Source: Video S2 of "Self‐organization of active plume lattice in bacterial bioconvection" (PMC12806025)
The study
The authors fill closed PDMS chambers (about 4 mm across, about 500 µm deep) with suspensions of the swimming, chemotactic bacterium Bacillus subtilis. The cells consume oxygen, which sets up a vertical oxygen gradient pointing upward. The authors ask how swimming along this gradient, together with gravity, affects where cells are found, and they vary cell density and chamber thickness.

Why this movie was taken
It is the low-density case (2.5×10^9 cells/ml) in the cell density series. The left panel is phase contrast and the right panel is fluorescence, showing the same field of view. The cells carry a fluorescent protein (the GFP strain listed is a sinI mutant, defective in matrix and biofilm formation), so brightness on the right reports local cell density. Time zero is when the suspension had been filled in and become homogeneous. The printed clock (h:m:s) runs from 00:00:00 to 00:41:39, about 10 s per frame judging from the frame count. Scale bar 1 mm.

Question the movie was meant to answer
At low cell density, does the distribution of cells across the chamber change over time, and if so, how?

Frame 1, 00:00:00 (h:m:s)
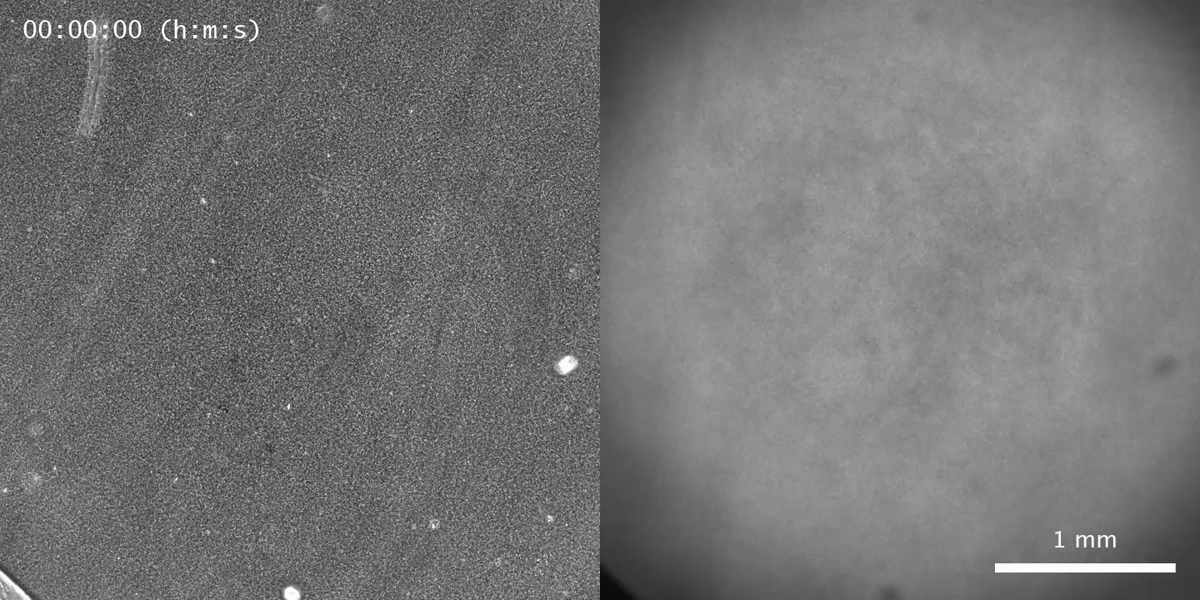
Swimming *Bacillus subtilis* fill this closed chamber as a nearly even suspension, with no pattern of dense and sparse regions yet. Each cell is a rod driven by a bundle of rotating flagella, alternating straight runs with tumbles that reorient it. Respiration draws down dissolved oxygen, while gas-permeable PDMS probably resupplies it from above, giving the upward gradient. In other work, *B. subtilis* senses oxygen through receptors such as HemAT and migrates toward the highest concentration available (PMC5516866). Because cells are slightly denser than water, a crowd gathered near the top makes a heavy layer over lighter fluid. If that layer outweighs the damping by viscosity and by cell dispersal, it sinks in plumes while cells swim back up: bioconvection. The experiment asks whether 2.5×10^9 cells/ml, the low-density case, is enough to redistribute the cells.

At time zero, GFP fluorescence is broadly even apart from faint, cloudy mottling about 0.1–0.2 mm across, which could be chance variation in local cell number, gentle stirring or unevenness left from filling. The dim periphery mostly reflects uneven illumination rather than fewer cells. As the view looks along the depth, GFP sums cells through the chamber's height, so upward accumulation alone could go unseen; lateral gathering should show.

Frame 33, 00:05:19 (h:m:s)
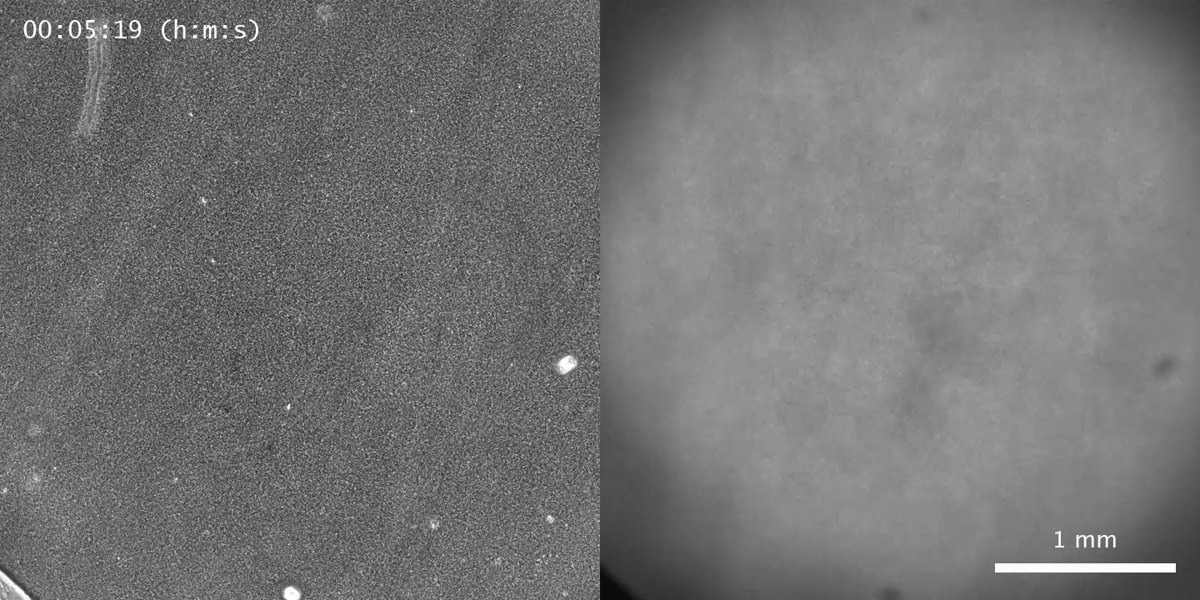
The cells have not gathered into plumes or any regular pattern over these five minutes; random swimming is probably spreading them sideways about as fast as anything concentrates them. GFP fluorescence stays broadly even. Its faint clouds, 0.1–0.2 mm across, last only about 20–30 seconds before others replace them, without gaining contrast. Structure left from filling would fade rather than be renewed, so the cells themselves are probably making it, through chance variation in local number and perhaps gentle collective stirring.

One exception is a slightly dim patch just below the chamber's centre. Averaged over a few minutes it keeps the same place, elongated outline and contrast from the start. Swimming cells should refill such a gap within minutes, so a fixed optical shadow is more likely than a real deficit of cells.

Upward migration may still be under way: cells swimming at roughly 20 µm/s (typical in other work) could cross 500 µm in under a minute if they swam straight, and a biased random walk would take minutes. This view cannot show it.

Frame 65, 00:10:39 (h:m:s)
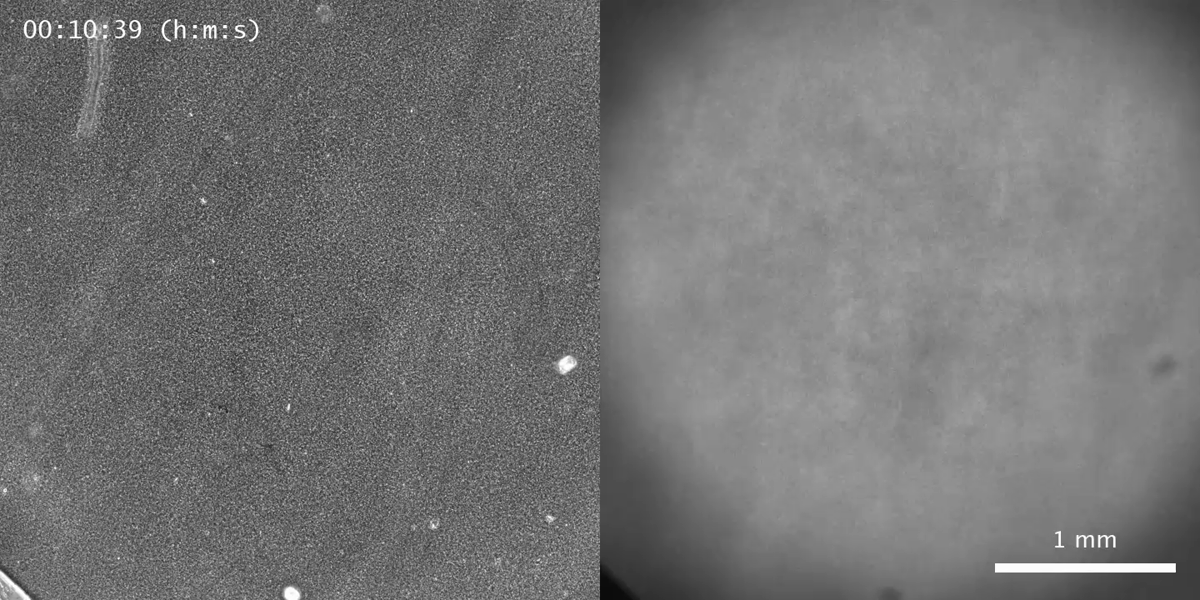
The cells still form no plumes or pattern after ten minutes, but they are slowly thinning near the side wall. Beside the one stretch of wall in view, 0.3–0.6 mm inside it, GFP fluorescence has dropped by about 4%, mostly between four and eight minutes, and phase contrast brightens there as expected from fewer cells. The centre changes by less than 1%. A weak inward shift along the wall is one explanation; local loss of fluorescence is less likely because both signals agree.

Using respiration rates typical of *B. subtilis* (around a million oxygen molecules per cell per second), this density would use up dissolved oxygen in about a minute without resupply. The vertical gradient has therefore probably formed, and cells may already be biased upward. If so, the extra weight near the top is so far too small for sinking fluid to outpace viscous damping and cell dispersal, though a slowly growing instability remains possible.

The clouds keep turning over within about half a minute, as random swimming and weak stirring would produce. The dim patch below centre stays in place, which again favours a fixed optical shadow.

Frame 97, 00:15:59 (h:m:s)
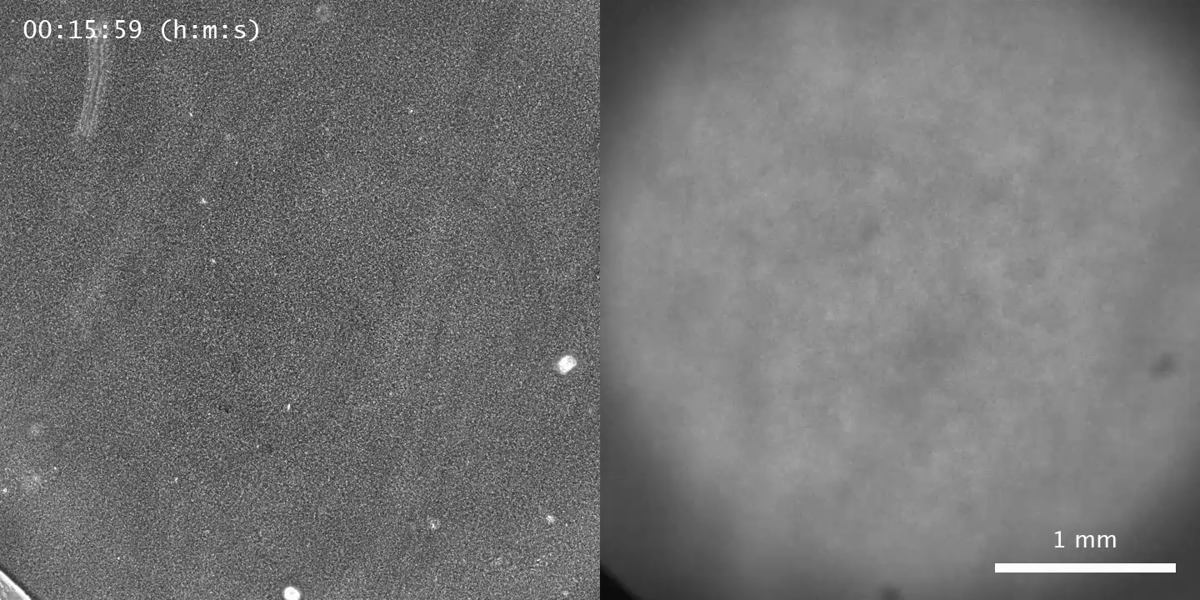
The cells have still not gathered into plumes or bands after sixteen minutes, but the suspension is becoming slightly less even. The short-lived clouds in GFP fluorescence vary about a fifth more strongly than in the first ten minutes, still without a regular spacing. Beside the left margin a very faint excess may be appearing, in GFP and as slight darkening in phase contrast. The dim patch below centre keeps its place, so it remains best read as an optical shadow.

The wait is becoming informative. If cells disperse at around 500 µm² per second (plausible for run-and-tumble swimmers), they explore the chamber's depth in roughly eight minutes, so any upward-biased profile has probably had time to form. Sinking driven by that top-heavy layer must still outpace viscous drag and random swimming. Stronger fluctuations without a pattern fit a layer close to that threshold, or only slightly above it and growing slowly. Another explanation is that oxygen shortage has slowed swimming and weakened upward accumulation; individual motility is not resolved here.

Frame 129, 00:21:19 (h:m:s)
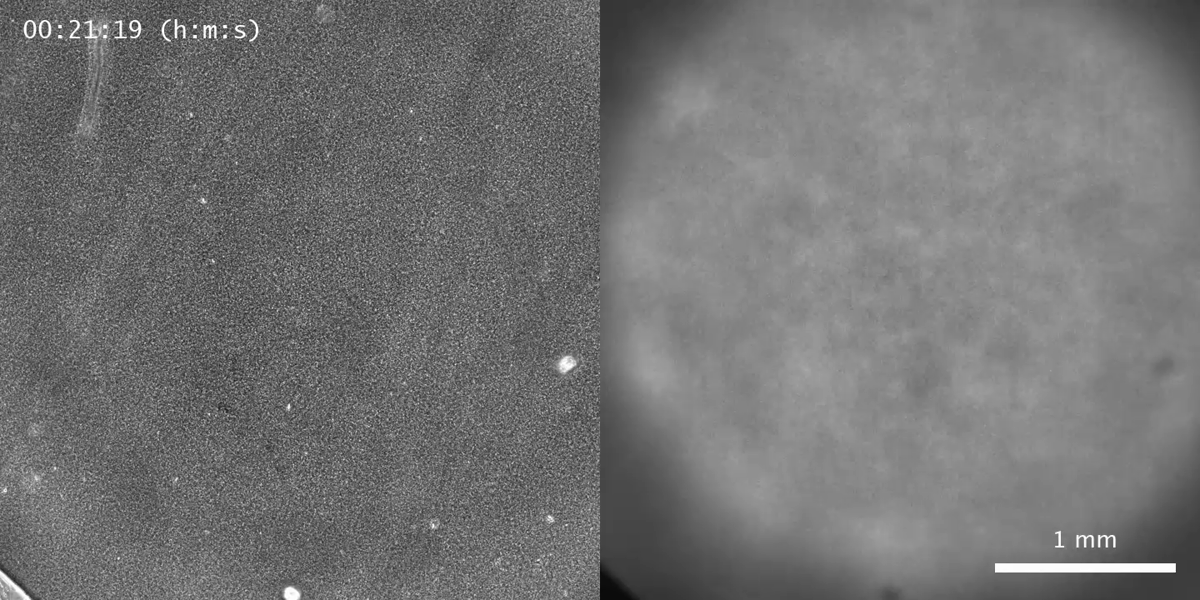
The cells still form no plumes or regular pattern across the chamber's middle, but they are beginning to gather in an outer arc. GFP fluorescence has brightened in patches along the left and lower margins of the lit area over roughly the last four minutes, fastest in the latest two. Phase contrast darkens at the same places, so cells are accumulating rather than glowing more. The patches are still diffuse, two to four tenths of a millimetre wide.

They do not sit against the wall: where the wall is in view, they lie roughly 0.9–1 mm inside it. The fluid between has thinned further, to about 7% less GFP than at the start. Simple attraction to oxygen at the side wall would pile cells on the wall, and only a slight excess is seen there. Slow circulation that draws cells together away from the wall fits better, although no flow can be seen.

The dim patch below centre keeps its average position while the clouds flicker over it, so a fixed shadow remains likely.

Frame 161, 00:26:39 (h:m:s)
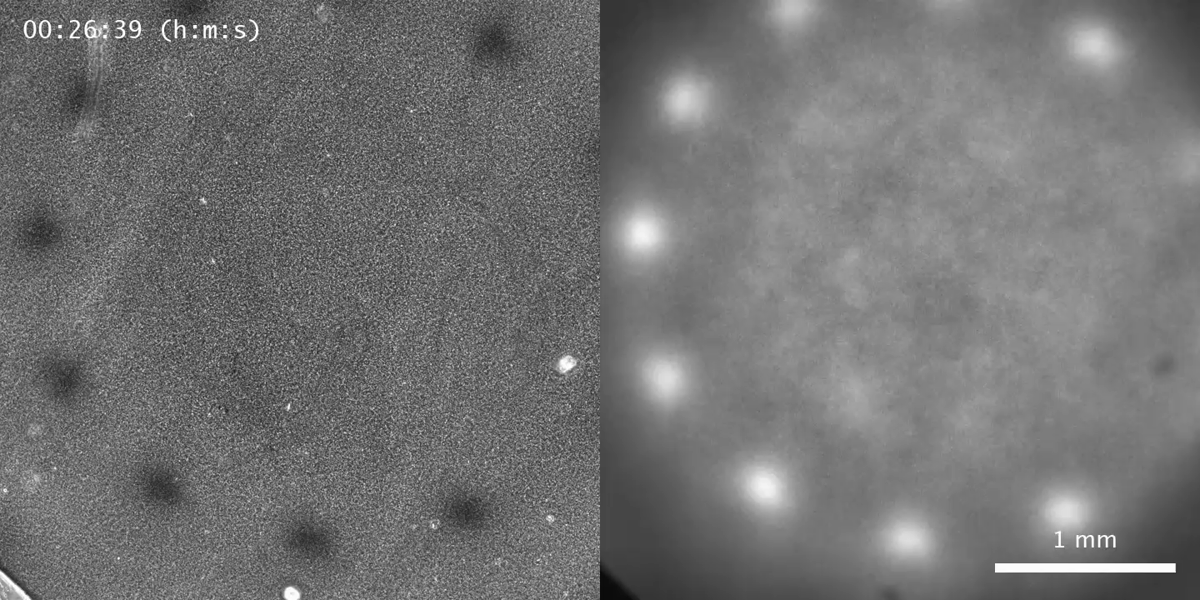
The cells are now gathering into regularly spaced clusters in an outer arc, most likely the dense cores of bioconvection plumes. GFP fluorescence shows the first cluster sharpening beside the left margin by about 22 minutes. Its neighbours on both sides follow almost together by 23:50, then two more by about 26 minutes, giving spots roughly 0.8–0.9 mm apart. Matching spots in phase contrast confirm real cell accumulation, and dimmer fluid between them suggests they draw on their surroundings.

Each cluster, about 0.25 mm wide at half its height, strengthens within a couple of minutes and then shifts by only about a tenth of a millimetre. Random swimming should blur it within about a minute, so inflow probably keeps replenishing it: heavy, cell-rich fluid sinks there while cells swim back up between plumes. The sinking itself is not visible from above.

Regular spacing near the chamber's depth scale, and a gap of about 0.9 mm to the visible wall, favour this over simple sidewall aerotaxis, though the wall may set where it starts. The arc also follows the edge of the lit area, so an effect of the excitation light is not excluded. This density now looks above threshold. The centre remains largely even, with a faint patch appearing inside the arc.

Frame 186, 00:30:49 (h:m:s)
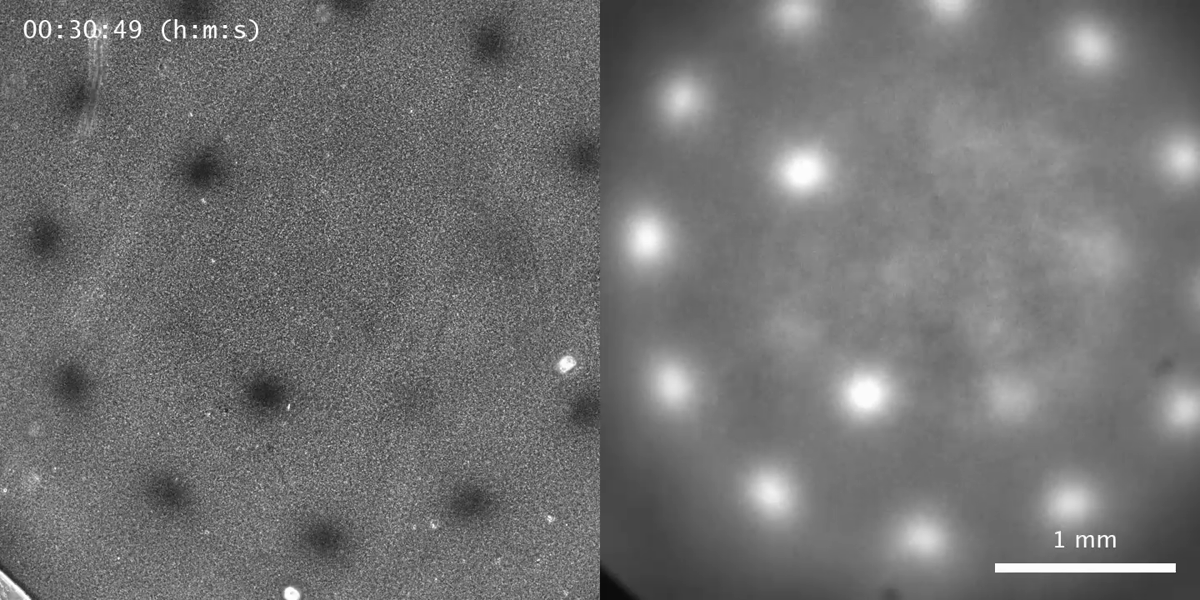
Plume formation is spreading inward from the outer arc, which now extends round the right side too. The faint patch noted at 26:39 lingered for over a minute, then GFP fluorescence sharpened into a compact core between 28:00 and 28:40. A second inner cluster condensed equally abruptly by about 30:10, and a third and a fourth are forming toward the right. The mature inner clusters darken strongly in phase contrast too.

Slow gathering followed by sudden sharpening fits positive feedback: sinking fluid pulls in surrounding cell-rich fluid, adding weight and speeding the descent. Lateral swimming is probably too slow, and cell division far too slow, to build a core in about a minute. Surroundings dim as cores brighten, supporting redistribution.

The inner clusters lie roughly 0.7–0.8 mm from their nearest outer neighbours, the same spacing as along the arc, and a weaker patch between the two strong ones has not matured, perhaps because they compete for its cells. Outer plumes may seed the inner ones through their return flow, though the centre could simply be unstable and slower. Several outer clusters also drift by up to 0.08 mm, some inward.

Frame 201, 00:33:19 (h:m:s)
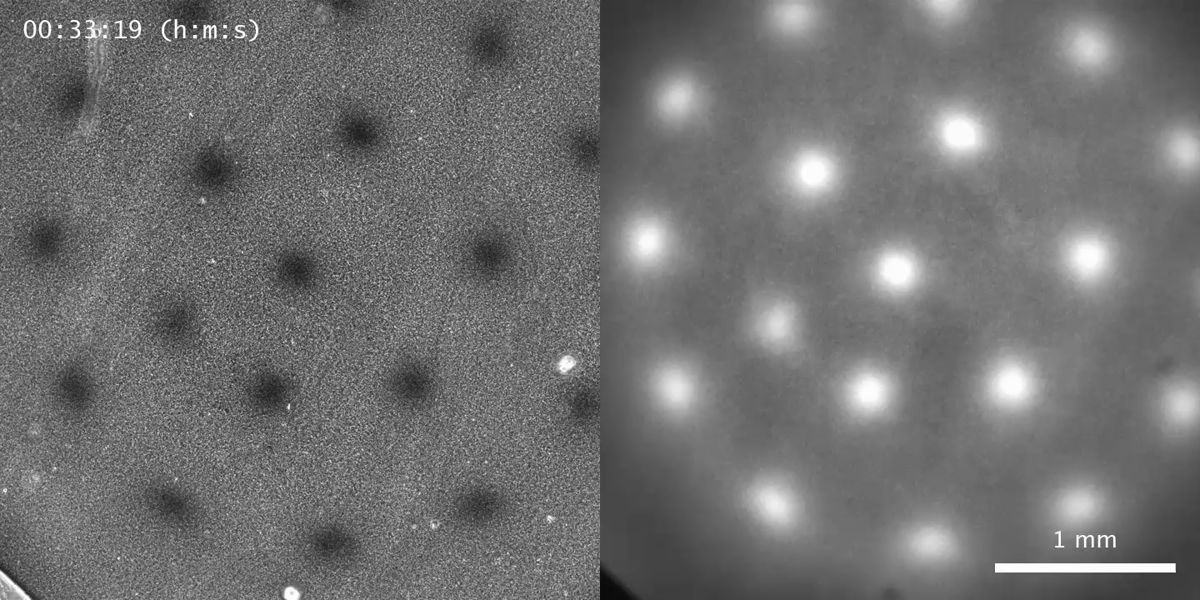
The cells have now organised most of the chamber into plumes: of the inner patches, four more have matured and one is still gathering. GFP fluorescence shows the third inner cluster sharpening by 31:39, its right-hand neighbour by about 32:00, then the central and upper ones almost together by 33:00. Each begins as a diffuse patch that lingers, then condenses within about a minute and darkens in phase contrast, as expected if sinking fluid draws in cell-rich surroundings. The haze between them clears by about a tenth meanwhile, so cells are being redistributed.

I was wrong to suggest that the weak patch between the two strong clusters had stalled through competition: it is now condensing, last of all, only about 0.65 mm from its nearest neighbours. Because this late cluster lies near the outer arc while the centre matured earlier, growth is not a simple inward front. The middle was probably unstable itself, with neighbouring plumes influencing where and when clusters form. Three of the inner clusters around the filling centre shift 0.05–0.08 mm toward it, while the lower outer clusters move outward by about as much without losing brightness. Shared return flows could move both.

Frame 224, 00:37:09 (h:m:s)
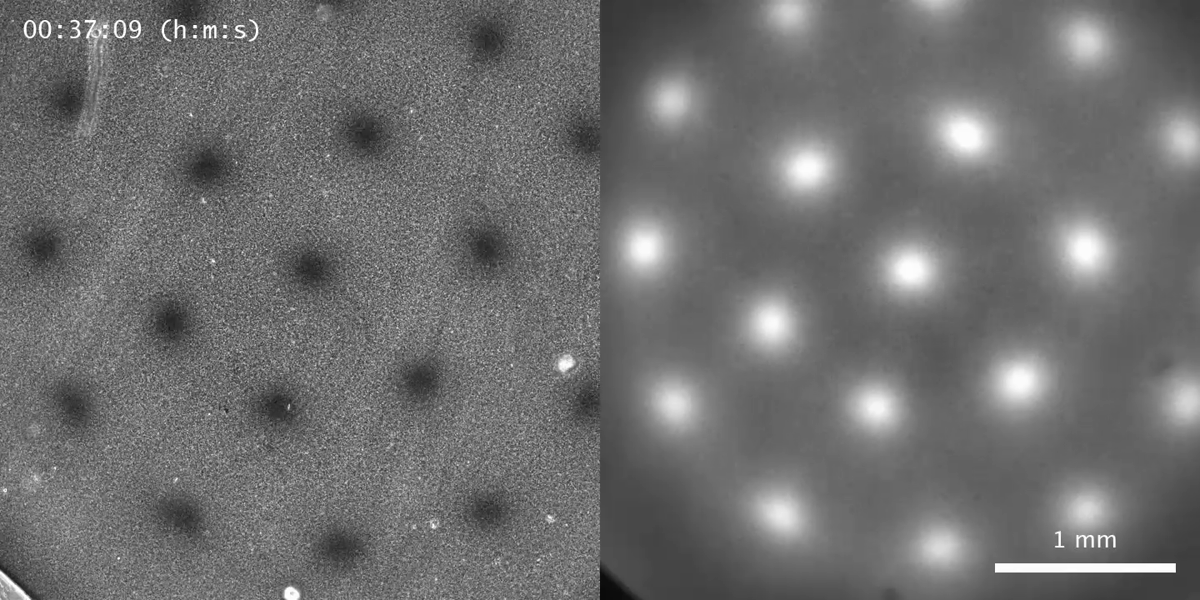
The cells now hold a fixed number of plumes in view, which rearrange instead of multiplying, but gathering goes on. The last diffuse cluster condensed by 33:59 and darkened in phase contrast. No cluster has appeared, merged or vanished since. The haze between plumes loses a further tenth or so of its GFP fluorescence while phase contrast clears there, and several inner cores darken further in phase. Capture by the plumes therefore still exceeds escape, though more slowly than before. Individual cells presumably keep cycling, sinking in the cores and swimming back up between them.

Spacing changes too. The latecomer barely moves while two inner neighbours retreat: the central one sideways by 0.07 mm and the lower one outward by 0.09 mm. Their distances from it grow from roughly 0.73 to 0.83 mm and 0.64 to 0.75 mm. Nearby lower outer clusters also shift outward, supporting the idea that new plumes push on older ones. This drift, up to about 0.4 µm/s, is far slower than swimming, so whole circulation cells are probably readjusting as neighbours share fluid and bacteria.

At the visible stretch of side wall a thin dense band is also building up in both signals, perhaps cells drawn by oxygen entering there or carried outward.

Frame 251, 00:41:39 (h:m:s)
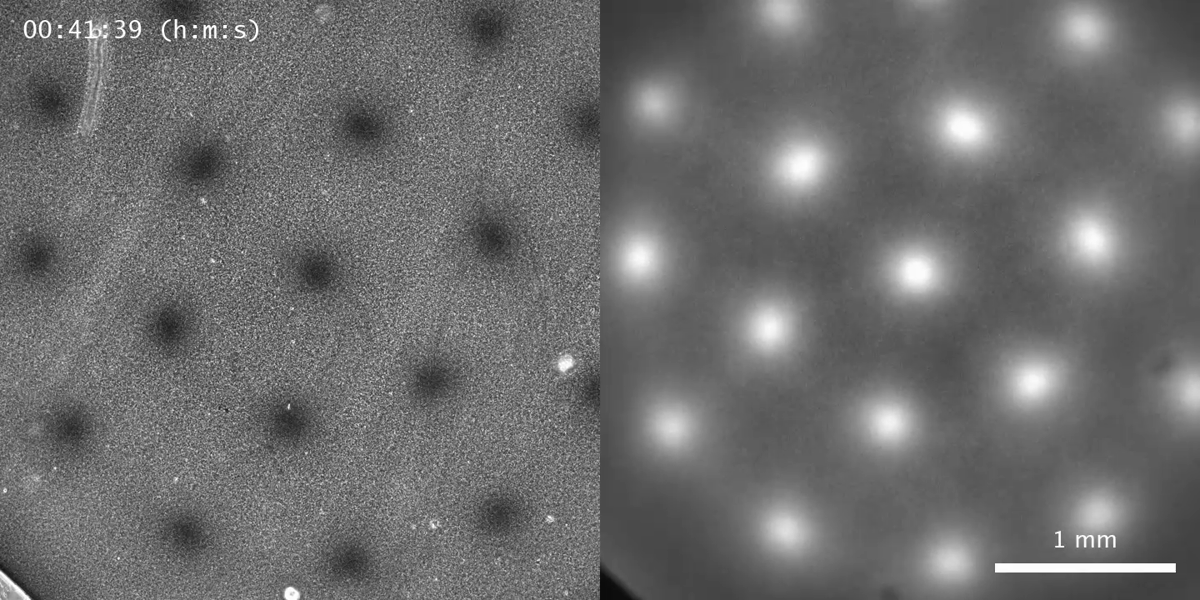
The plumes persist as separate circulation cells, but the array is slowly spreading outward. No plume appears, merges or vanishes. GFP fluorescence and phase contrast show most cores shifting outward, by up to 0.13 mm, while the central one moves least among the neighbours that gave way earlier. The lower inner plume's distance from the latecomer grows further, from about 0.75 to 0.85 mm, and the outer plumes below it shift along with it, keeping their gaps nearly constant. The tightest gaps have widened most, so spacing is becoming more even, about 0.8–0.9 mm almost everywhere. The push therefore probably passes from plume to plume through their return flows, although a weak chamber-wide outward circulation could look similar.

The fastest drift, 0.4–0.5 µm/s, is no slower than before. Several outer cores dim in GFP, especially at the upper left, but keep their strength in phase contrast, so they are mostly moving into weaker illumination rather than losing bacteria. The fluid between plumes goes on clearing, more slowly, and the dense band at the visible wall keeps strengthening.

Even at this low density, then, cells do redistribute: after about 20 minutes of near-uniformity they formed persistent, slowly shifting clusters, consistent with bioconvection.

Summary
*Bacillus subtilis* respires away the dissolved oxygen and probably swims up the resulting gradient. Because cells are denser than water, those gathered near the top make a heavy layer that can sink as plumes while cells swim back up between them. For about 16 minutes the suspension stayed nearly even from above, with short-lived clouds that slowly strengthened and slight thinning near the visible wall. Faint patches then grew in an outer arc, about 0.9 mm inside that wall, and the first cluster sharpened by about 22 minutes. By 26:39 the arc held clusters about 0.8 mm apart, bright in GFP fluorescence and dark in phase contrast. From 28:00 to 33:59 inner clusters condensed, each within about a minute, while the fluid between them dimmed. After that no cluster appeared, merged or vanished, but to 41:39 the fluid between them kept clearing, most clusters drifted outward at up to 0.4–0.5 µm/s, spacing evened out, and a dense band grew at the visible wall. Such sharp clusters must be continually refilled against random swimming, most likely by flow, although neither the sinking nor the upward swimming is visible from above.

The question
Yes: at low density the distribution does change, from nearly uniform to an array of separate dense clusters. The movie answers this clearly for the horizontal distribution. Frames at 00:00 and 10:39 show no pattern, 26:39 shows the outer clusters, 33:19 the filled interior and 41:39 the persistent, slightly shifted array. Matching spots in both channels, and fluid between them that dims in GFP while clearing in phase contrast, show that cells moved, rather than GFP simply brightening. The cause is answered only partly. Bioconvection fits the spacing and persistence, but oxygen, flow and cell height were not measured, the brightest cores saturate the display, and most of the wall lies outside the view.

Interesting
1. The roughly 20-minute delay outlasts the few minutes oxygen depletion and upward bias should need. Slow instability near threshold could explain it, and the gradual strengthening of clouds and outer patches before the clusters fits that; cell growth raising density past threshold is another possibility. I am sure of the delay, not its cause. Repeat it with growth blocked, tracking motility, oxygen and cell counts.

2. Clusters formed first in an outer arc, but the interior did not fill as a simple inward front. The wall may trigger plumes through oxygen entry or altered flow, while the centre is unstable by itself. The arc is also concentric with the area lit for GFP, and blue excitation can disturb *B. subtilis* (it halted growth in other work, PMC7193368), so light could have influenced its position. I am confident of the order, unsure of the trigger. Coat the side walls against oxygen, change chamber width or shape, and repeat in phase contrast only or with the lit area moved.

3. The mature array drifts outward and its spacing becomes more even, while cells also build up at the visible wall. Plumes may push on one another, though a chamber-wide flow could do the same. I am sure of the drift, less of its cause; outer clusters dim in GFP but not in phase contrast, so there is no good evidence that they lose cells. Track tracer beads, single cells and total signal per cluster, with even illumination and no saturation.

